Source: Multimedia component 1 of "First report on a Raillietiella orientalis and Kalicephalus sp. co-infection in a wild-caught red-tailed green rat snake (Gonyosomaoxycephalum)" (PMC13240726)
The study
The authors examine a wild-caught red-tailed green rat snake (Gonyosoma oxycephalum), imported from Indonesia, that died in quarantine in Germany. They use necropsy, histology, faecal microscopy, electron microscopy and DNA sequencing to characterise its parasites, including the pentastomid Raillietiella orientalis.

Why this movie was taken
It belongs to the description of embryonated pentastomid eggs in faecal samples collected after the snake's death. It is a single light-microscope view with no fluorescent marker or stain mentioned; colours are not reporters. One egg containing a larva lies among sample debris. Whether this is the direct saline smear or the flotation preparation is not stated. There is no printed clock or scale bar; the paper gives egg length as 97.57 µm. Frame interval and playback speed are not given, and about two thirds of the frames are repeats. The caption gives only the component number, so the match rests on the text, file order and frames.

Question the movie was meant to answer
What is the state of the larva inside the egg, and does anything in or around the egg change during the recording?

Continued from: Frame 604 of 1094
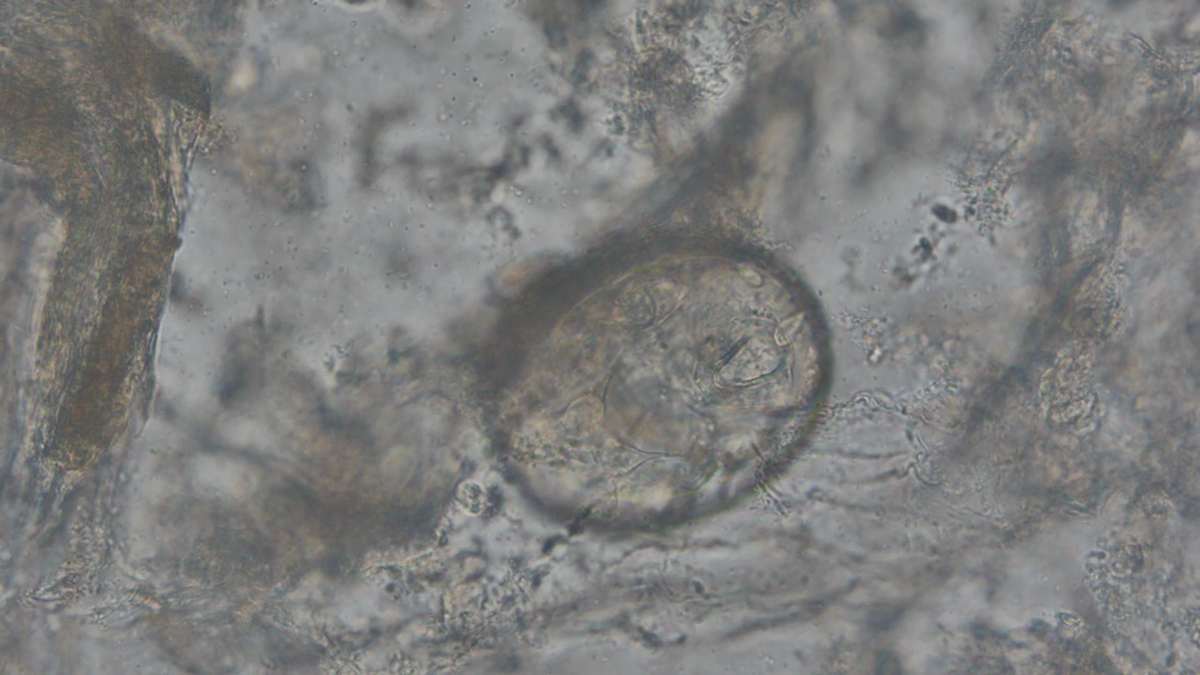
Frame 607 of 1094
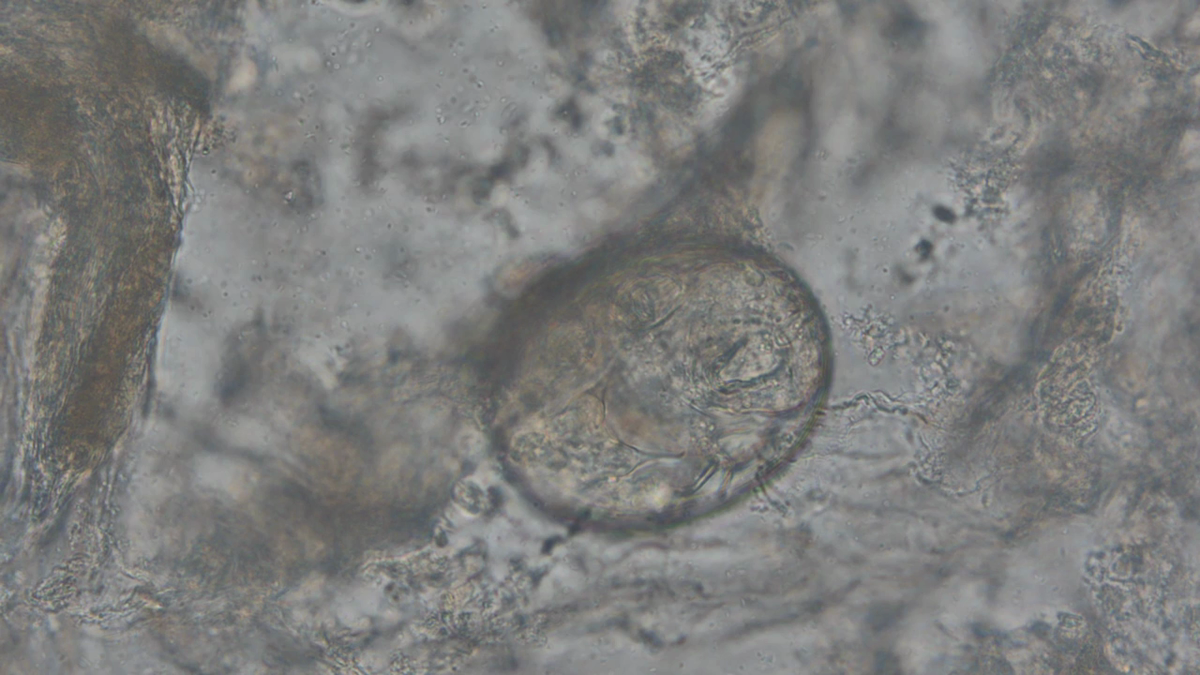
The larva shows no definite movement over these three frames. The focus has moved to another depth: the probable mouth frame and the wedge ahead of it soften without shifting, while debris well outside the egg changes sharpness too. The wedge's rapid fading here favours focus over muscle action as the reason it cleared earlier, and it should not be read as the piercing apparatus being withdrawn.

The new plane brings a pair of dark, hard points back into view near the shell, probably the claws followed earlier. They remain close together, only slightly angled apart, so the limb shows no new wide splay, although any movement while it was out of focus would have been missed. Across the body, the ring-like outline now contains several short lines. It could be the base of another limb, but no claws can be confirmed. The crease between body regions is also sharper, consistent with a larva folded to fit its shell, which still shows no opening.

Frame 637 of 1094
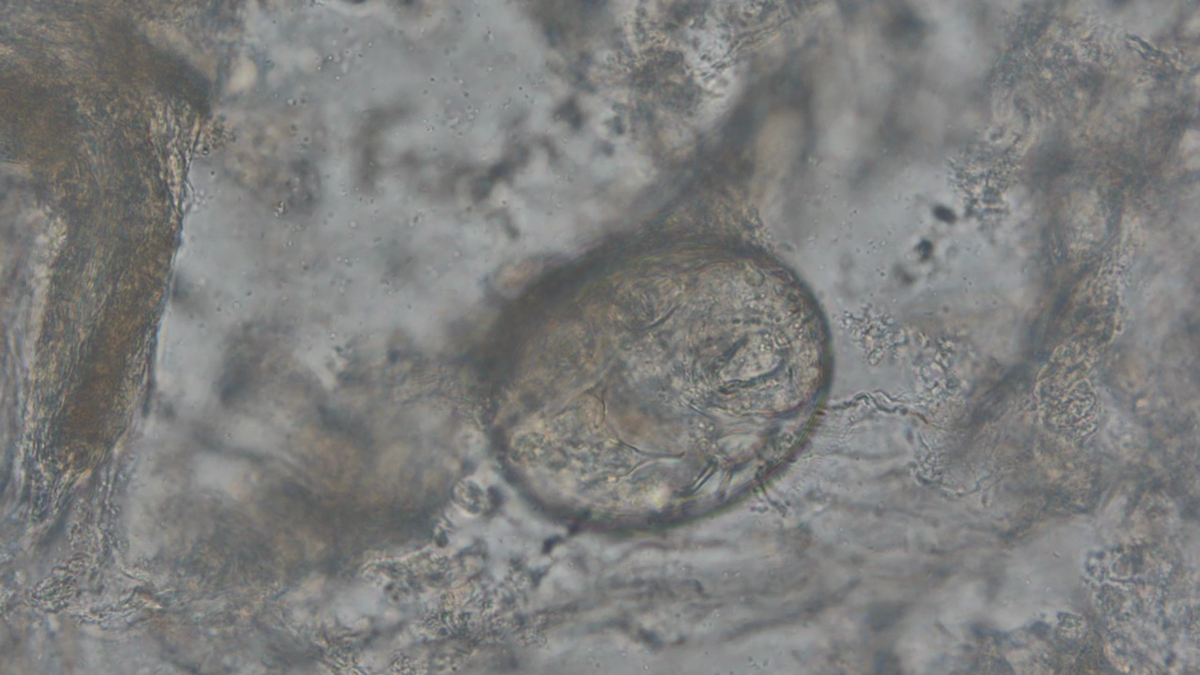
The larva stays at rest in this plane. Its claws keep their narrow angle close to the shell, and the crease between body regions and the probable mouth frame hold their places. Focus is steady here, so a wide claw swing like the earlier one should have been visible. The limb is therefore quiet for this interval, although very small or out-of-plane contractions could still be missed. The shell shows no opening.

The change is in the fluid beside the egg, where the finest particles keep shifting individually without an obvious shared direction. The large, dark clumps near them stay fixed, but a loose, blurred group of grains close to the egg still creeps on in the same direction as before. On the other side of the egg, the dark grain cluster reaches the edge of a debris mass and fades out of focus. Weak flow thus persists, and Brownian motion adds the jostling of the smallest particles, which it moves far more than large ones. Some particles may be gut bacteria, but no sustained directed path shows that they are swimming.

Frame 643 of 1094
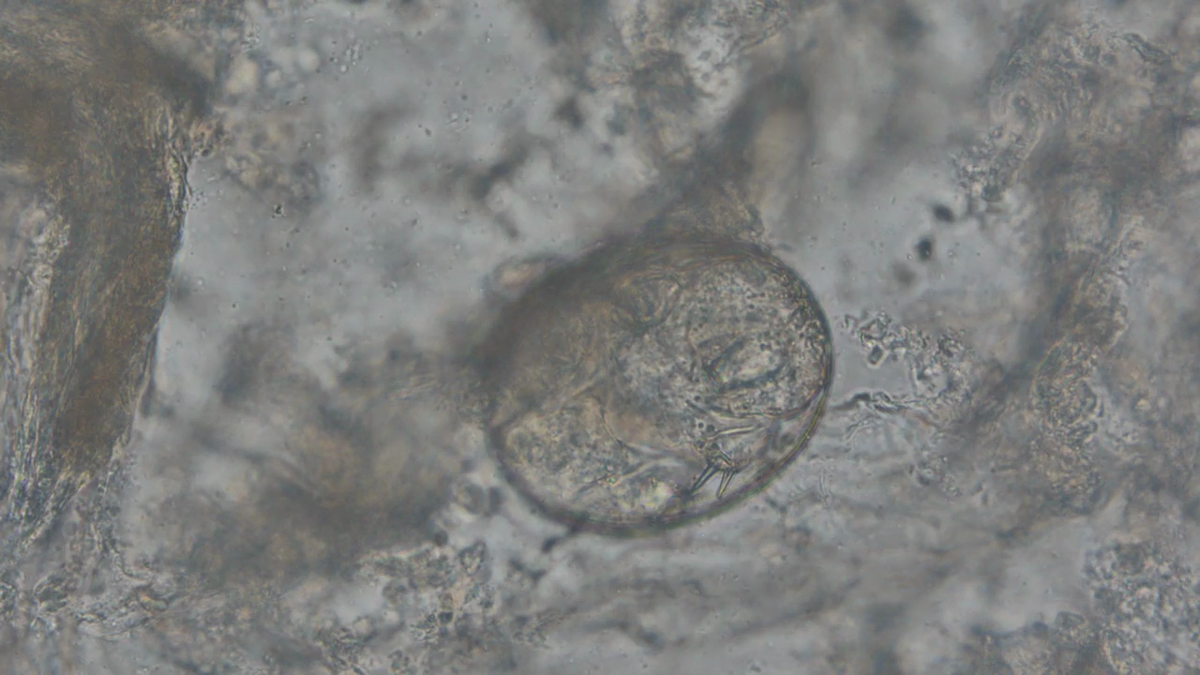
The larva makes no definite movement here. The focus jumps midway to another depth, changing the sharpness of the egg and the debris well outside it together, and then settles. The claws darken and sharpen but keep their place and narrow spread, so the limb is not opening.

The new plane shows how the limb is built. The two claws taper toward the shell and converge inward on a compact base crossed by short, dark lines, which strengthens the reading of a pair on one limb. Those lines are probably stiff cuticle supporting the claws, where muscles could pull to produce the earlier opening and closing, although no muscle can be identified. Fine lines running from near this base into the body could mark the limb's edge or folds of cuticle.

Granules turn dark again, reversing their earlier optical switch rather than showing use of reserves. The shell's rim looks thinner and crisper for the same reason, and it remains closed beside the claw tips.

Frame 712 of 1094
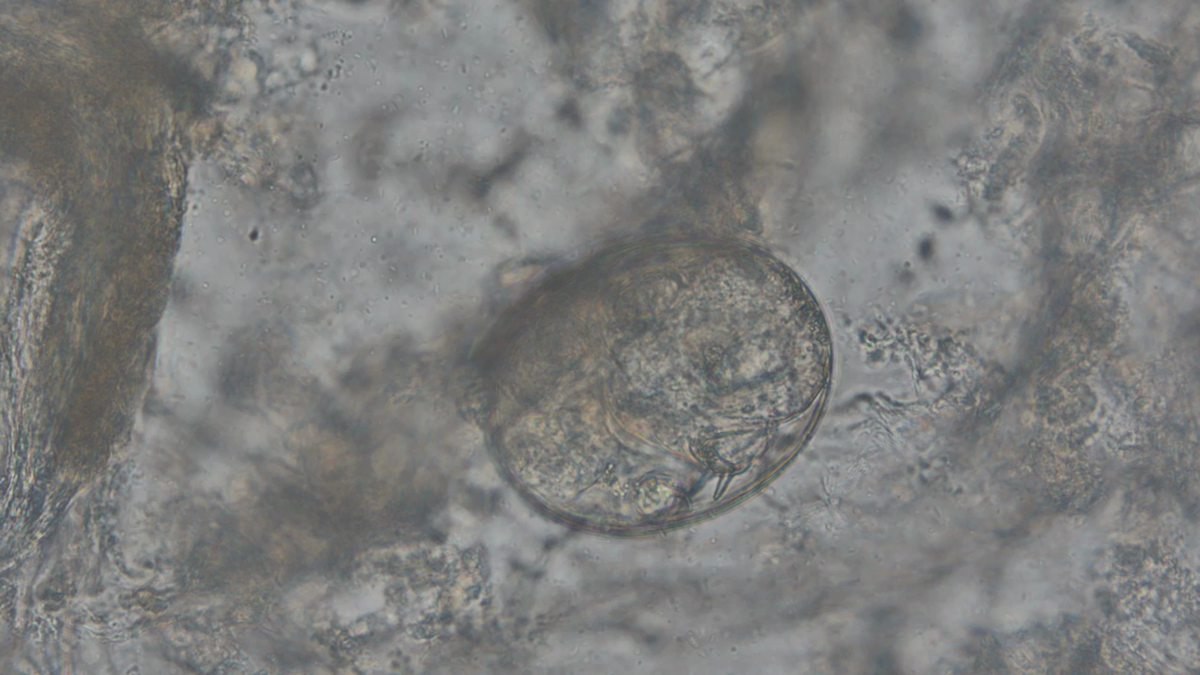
The larva slowly moves the limb while keeping its claws together. Over most of the interval the limb and the soft body wall beside it slide outward toward the shell by up to about 1 µm, while the body crease, the shell and the debris outside stay put. The claws ride along with their narrow spread almost unchanged. This is roughly the reverse of the inward pull that went with the early opening, so the limb is probably being extended or relaxing. It shows that the limb can shift as a whole without opening its claws.

Near the end, debris outside the egg changes sharpness together with the larva, so a shift of focus follows. In the new plane the limb stands out as a short, blunt lobe with stiff-looking lines converging at the claw base, a fluid-like gap separating it from the shell. One claw stays sharp while its partner fades, probably because they lie at different depths. The bright structure beside them now looks like a rounded, granular body with a distinct edge. It moved independently of the claws earlier, so it is more likely part of another limb seen end-on than a yolk or lipid inclusion, though neither is proven. The shell remains unbroken where it is sharp, so the larva is still enclosed.

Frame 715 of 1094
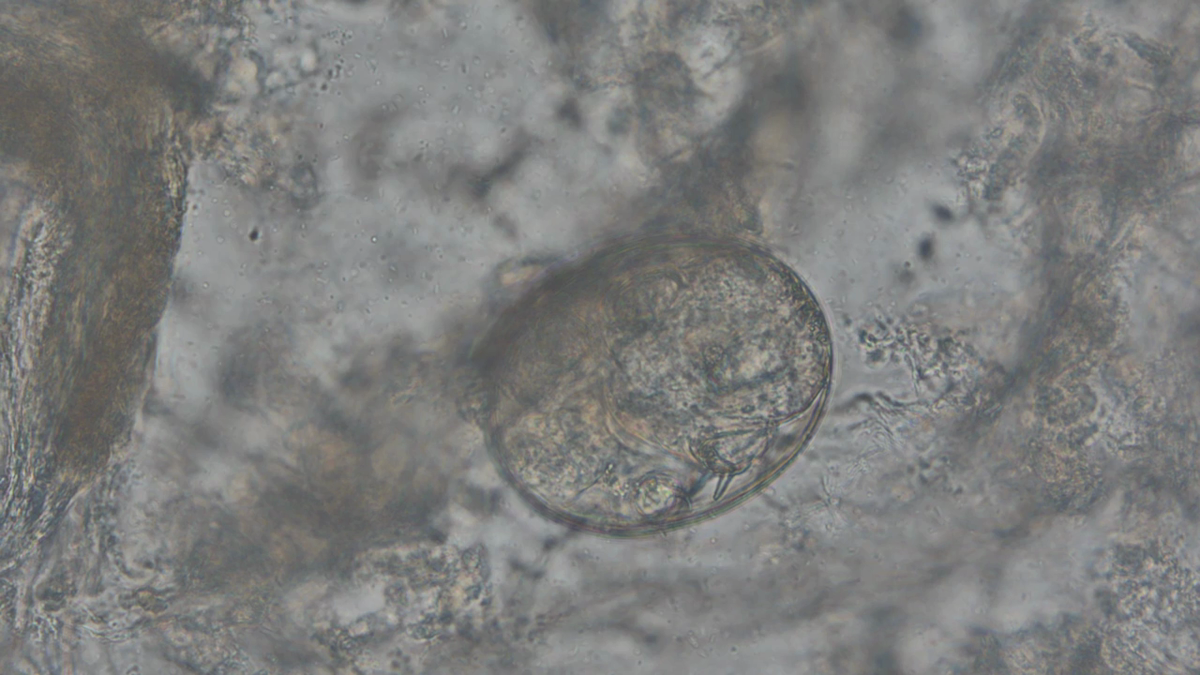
The larva does not visibly change over these three frames: the claws, the lines at their base and the rounded granular body beside them keep their arrangement, and the shell still looks closed. Because many frames are repeats, this may be only one new image, so it cannot exclude slow or weak contractions like the limb's recent slide.

Debris outside the egg also keeps its sharpness, so the focus has settled with the limb in a readable plane. One claw remains sharper than its partner without any shift in position, which fits the two lying at different depths better than a continuing movement. The narrow clear gap between the body's edge and the shell also persists. It is probably fluid, and would give the limb room to work its claws, as it did earlier, without the whole larva turning.

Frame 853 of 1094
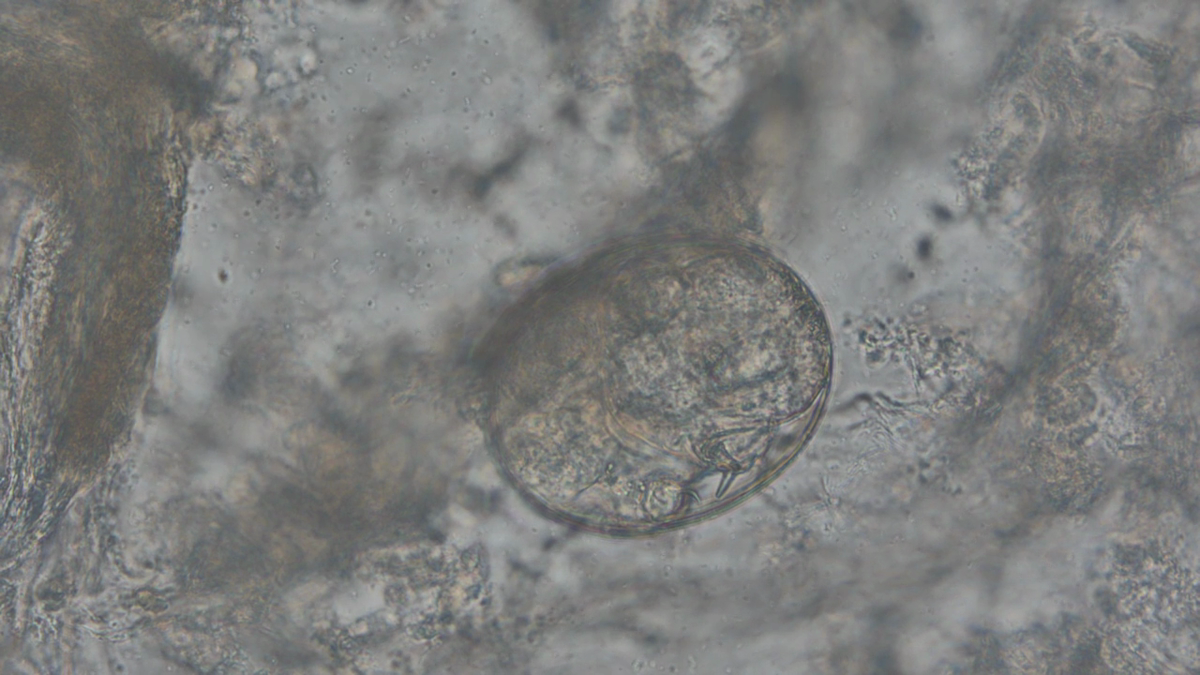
The larva becomes active again, with two movements in turn. First the rounded granular body beside the claws makes a quick move of about 2 µm toward them and stays there, while the claws hold still. Then the softer-edged claw lying along the body slowly swings away from its partner and stays open to the end of the interval, about a quarter as far as in the early bout. The sharp partner keeps its angle, although the stiff lines at the base shift with the limb. The shell and the debris outside keep their place and sharpness, so neither drift nor focus explains this. One claw moving while the other stays put suggests that the two can be rotated separately, though a tilt of the limb in depth could contribute.

The granular body repeats the kind of move it made during the early claw bout, and a curved, pointed line now shows beside it. It is therefore probably the end of a second limb with its own claw, which remains to be confirmed.

In the fluid, a small dark grain drifts steadily toward the large debris mass, away from the egg, while the dark clumps on the egg's other side stay almost fixed. Weak local flow probably carries it. The shell still shows no opening.

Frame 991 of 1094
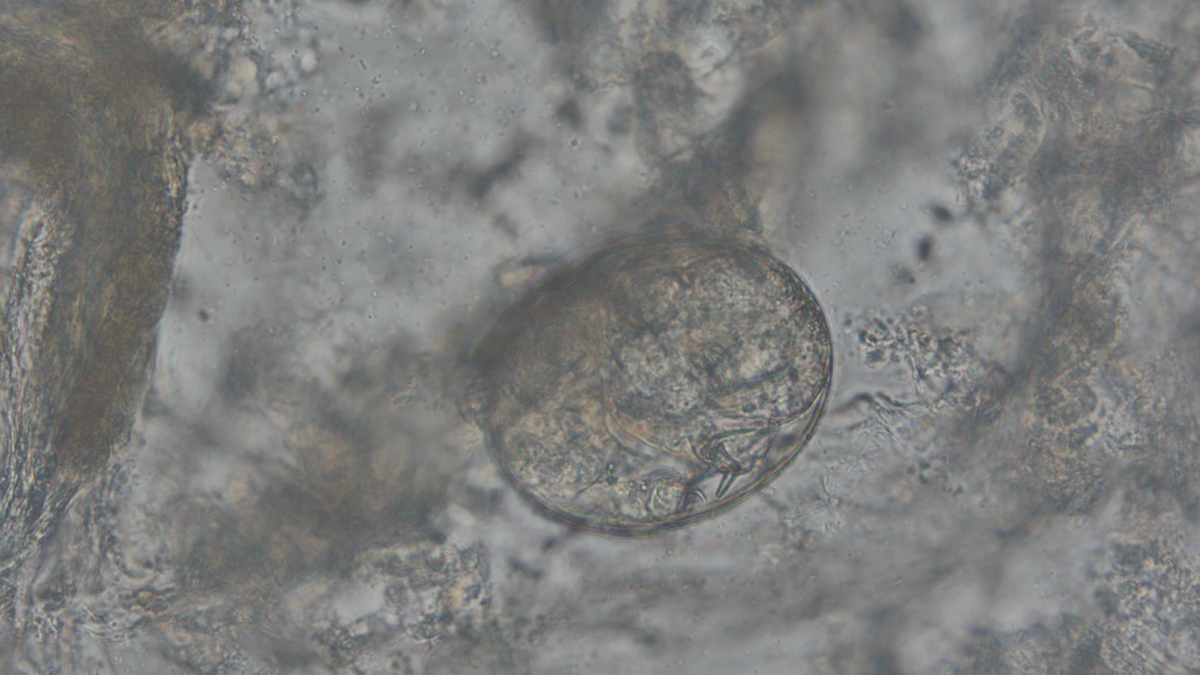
The larva keeps working its claws: the one lying along the body closes back toward its partner early in the interval, then swings open again and is still open at the end. The sharp partner does not change its angle. Focus is nearly constant and the shell stays still, so this is a third opening of the limb, smaller than the first and similar to the second. Repeated opening and closing is hard to explain by passive settling and points to muscle working against a second muscle or against the spring of the cuticle.

Other parts take part. The rounded lobe on the opposite flank shifts by about 1 µm around the time the claw is closed and returns by the end, as another limb or a contracting body wall would. The rounded granular body edges slightly closer to the claws. The body crease stays in place, so the larva moves its parts without turning over. Its activity so far is a series of slow, short bouts, and nothing yet suggests that it is failing.

In the fluid, the small dark grain keeps drifting slowly and blurs slightly, now moving mostly along the edge of the large debris mass. The grains on the egg's other side stay nearly put, so weak flow is strongest along that channel. The shell remains closed where visible.

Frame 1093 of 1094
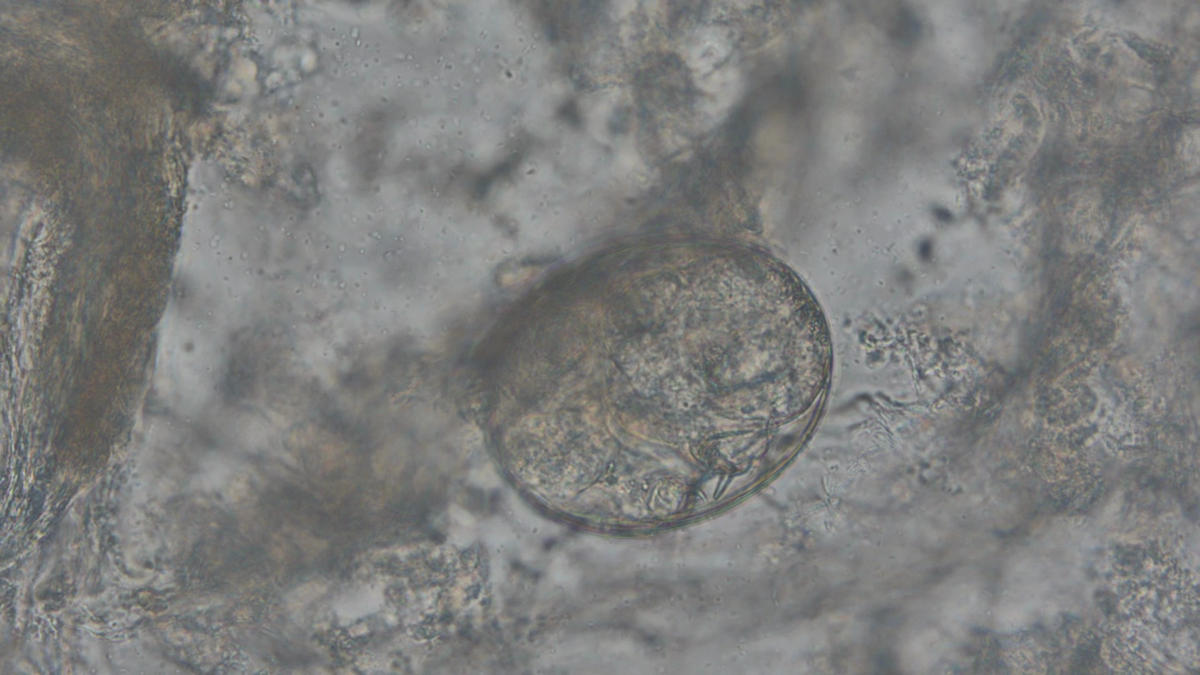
The larva is still moving when the recording ends, and still enclosed. Early in the interval the claw lying along the body closes once more toward its partner. Late on, the partner itself tilts slightly and the limb base and nearby body wall slide toward the rounded granular body, while the lobe on the opposite flank shifts again. The shell and the debris outside keep their place and sharpness, so these are movements of the larva. The limb has thus opened and closed three times in the planes where its claws could be followed, with smaller shifts in between. The later swings were smaller than the first, but this claw was then out of focus and may have been moving partly in depth, so they do not show that the larva was tiring.

Such slow, intermittent work by several parts, without rolling or pushing on the shell, fits a live larva waiting in its egg after outliving its host. Outside, the small dark grain drifts on along the large debris mass and slightly toward it, probably in weak local flow, while clumps on the egg's other side stay put. The visible shell shows no opening, so hatching is not seen, and infectivity remains untested.

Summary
Adult *Raillietiella* live in the snake's lung. From other work, their eggs pass up the airway, are swallowed and leave in faeces (PMC3176809), then wait for an intermediate host whose gut the clawed larva crosses. Here a well-formed larva fills its shell and moves repeatedly. Its paired claws spread apart by about frame 139 and close to nearly parallel by 277, while the shell and nearby debris hold still. One claw then opens and closes twice more, by a smaller amount (about 775–915 and 930–1025). Between these bouts the limb slides slowly (643–712), and a rounded body beside the claws moves about 2 µm toward them (about 185–215 and 731–755), returning after the first move. A lobe on the opposite flank also shifts. Muscles probably drive at least one phase of each movement, with cuticle recoil possible in the other.

Focus changes reveal a U-shaped frame with a wedge ahead of it, probably the mouth support and piercing apparatus (412–604), and later the stiff base of the claws (643 onward). Outside, grains drift in probable weak flow and the finest particles jostle. The visible shell stays closed to frame 1093. Real durations are unknown.

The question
The movie answers this largely. The larva is developed, enclosed and alive: its claws open and close three times independently of the shell, which focus change or egg drift would not explain, and other parts move too. It rests in between, clearly at 375–409, 553–603 and 609–637. The abrupt changes at 373, 412, 607, 643 and near 712 are optical. Around the egg, small grains drift slowly, but none is seen entering it. No opening or hatching is visible. The movie cannot show how often the larva moves in real time, what moved out of focus, or whether the larva is infective.

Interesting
1. The larva moves its parts in separate turns: the rounded body shifts while the claws are still, then one claw swings while its partner holds its angle (715–853). This could mean separate control of limbs and claws, or one contraction seen unevenly through depth. I am confident of the movements, less so of separate control. Timed recordings at several depths at once would separate these, and many eggs at several ages and temperatures would show how activity changes.

2. The probable mouth frame shifts by only about a third of a micrometre, probably dragged by the limb, and the wedge shows no thrust (415–604). The larva may be equipped to penetrate tissue but await host cues. The identification is moderately likely and the cue idea speculative. Focus stacks or electron microscopy could test the anatomy, and exposure to insect or amphibian gut fluid the response.

3. The rounded body beside the claws and the lobe with a ring-like outline on the opposite flank both move repeatedly, which favours further limbs over yolk droplets or passive folds. A curved point beside the first could be a claw. My confidence is moderate for the first and low for the second. Confocal stacks using cuticle autofluorescence, or gently freed larvae, could resolve them.

